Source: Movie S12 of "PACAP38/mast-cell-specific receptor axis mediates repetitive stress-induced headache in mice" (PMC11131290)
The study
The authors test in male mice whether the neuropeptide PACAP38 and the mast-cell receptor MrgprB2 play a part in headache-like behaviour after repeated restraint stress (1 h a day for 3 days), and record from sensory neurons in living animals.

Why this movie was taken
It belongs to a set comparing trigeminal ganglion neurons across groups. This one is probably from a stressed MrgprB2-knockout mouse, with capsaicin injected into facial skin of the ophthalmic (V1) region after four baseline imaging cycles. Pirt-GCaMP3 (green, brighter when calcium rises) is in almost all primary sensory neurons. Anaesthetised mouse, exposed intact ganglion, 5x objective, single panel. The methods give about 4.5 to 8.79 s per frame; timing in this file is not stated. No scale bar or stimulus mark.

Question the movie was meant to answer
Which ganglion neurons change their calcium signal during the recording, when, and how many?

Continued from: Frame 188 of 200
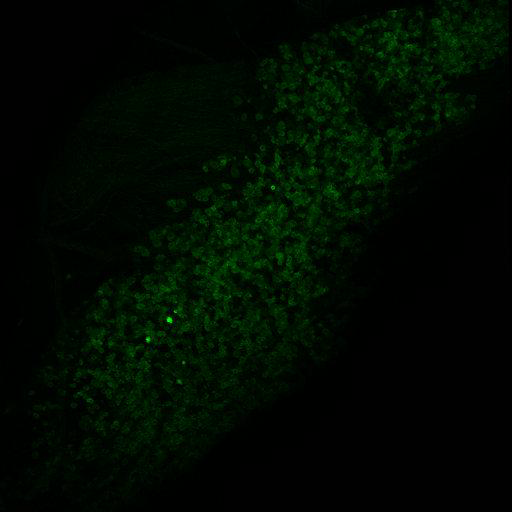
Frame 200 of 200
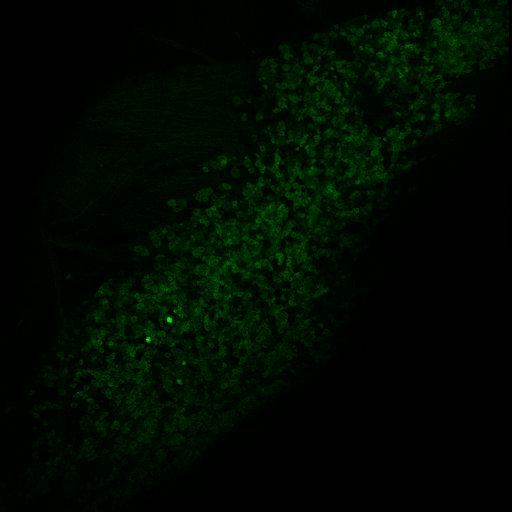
The bursting mid-ganglion neuron is active to the end of the recording. Its soma is bright at frames 190 and 191, raised at 193 and from 196 to 199, and back at baseline at 200, while surrounding rims stay visible. From frame 94 on it has started a burst about every three or four frames with no long pause, so firing stays irregular but persistent, and calcium clearance intact.

The small soma beside the brightest persistent cell is raised once more at frame 190. The flickering soma toward the outer end fires more often than before, in six of the frames from 189 to 194, and the soma that flashed at frame 171 is raised again in several frames between 189 and 197. A soma toward the margin opposite the axon sheet stands out only at frame 196, a weak candidate.

Across the movie, activity amounts to one persistent burster, a group of about six somata at frame 158, several cells that fire repeatedly but briefly, and one bright soma whose signal rose by about 40% between frames 130 and 165. No lasting, broad recruitment appears in this plane, and without a marked injection or comparison animals neither capsaicin nor MrgprB2 loss can be credited.

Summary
Trigeminal ganglion neurons carry signals from the face and dura to the brainstem. When spikes invade the soma, voltage-gated channels admit calcium, GCaMP3 brightens, and pumps and exchangers then restore rest. Most of the hundreds of somata here stayed at rest for all 200 frames (about 15–29 min if the stated rates apply).

Early on, one bright soma went dark at frame 3, another stayed raised from frame 7 to 19, two more flashed, and a fourth bright soma faded smoothly by about frame 35. One neuron burst from frame 42 to 54. A mid-ganglion neuron burst every three or four frames from frame 94 to 199, clearing its calcium between episodes. Another fired strongly at frames 102–104 and again at 108. Four adjacent neurons and two others rose together at frame 158 (about 12–23 min); the four were near rest within four frames, the slowest of the others by frame 166. One of the two persistently bright somata gained about 40% between frames 130 and 165. The tissue jumped abruptly at frames 20, 39–40, 70, 90, 108, 158 and 179; somata that only sharpened or blurred then are not counted.

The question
Partly answered. About nineteen neurons changed signal: five in the first 35 frames (off at 3; 6–7; 7–19; 9, 19, 58 and 169; a slow fade), two that flashed sparsely (34 and 150; and many single frames from 4 to 194), one at 42–54, the burster at 94–199, one at 102–104 and 108, six at 158, one at 171–197, one at 179–181, and one slow riser from about 130. The first soma lit again at 188–190. Single weak flashes (68, 152, 196) are excluded, and small or out-of-plane events may be missed. No lasting, broad recruitment appeared. Other recordings of the series with capsaicin or a filament are 15 frames long and labelled on screen; this one is not, so it may contain no skin stimulus. No cell is a proven capsaicin responder and no knockout effect can be inferred.

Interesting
1. One neuron bursts about 28 times from frame 94 on, without a long pause. Unstable membrane excitability or intermittent peripheral input could drive it. I am confident that it is one cell, since its position never changes, but less sure of the rhythm, because bursts can fall between frames. Faster imaging, then local anaesthetic on the peripheral nerve, would test this.

2. Firing coincided with tissue movement: the group at frame 158 with the largest jump, single cells at 108 and 179, and a burster starting soon after 39–40. Other jumps (20, 70, 90) brought no clear response. A touch to the face could both move the ganglion and excite its neurons, or motion could excite somata directly; in nerve-injured dorsal root ganglia, pressing on vessels evokes clustered firing (PMC12140901). I am confident of the joint rise, not its cause. Time-stamped touch, vessel imaging and a gap-junction blocker such as carbenoxolone could separate these.

3. The two brightest somata diverge. One climbs steadily by about 40% and looks larger, while the other loses about a fifth over the second half and surroundings stay flat. Slow calcium build-up from tonic firing or failing clearance is likely. Confidence is moderate, because some of its pixels saturate and depth drifted. A calcium-insensitive reference fluorophore, z-stacks and a death-marker dye would help.

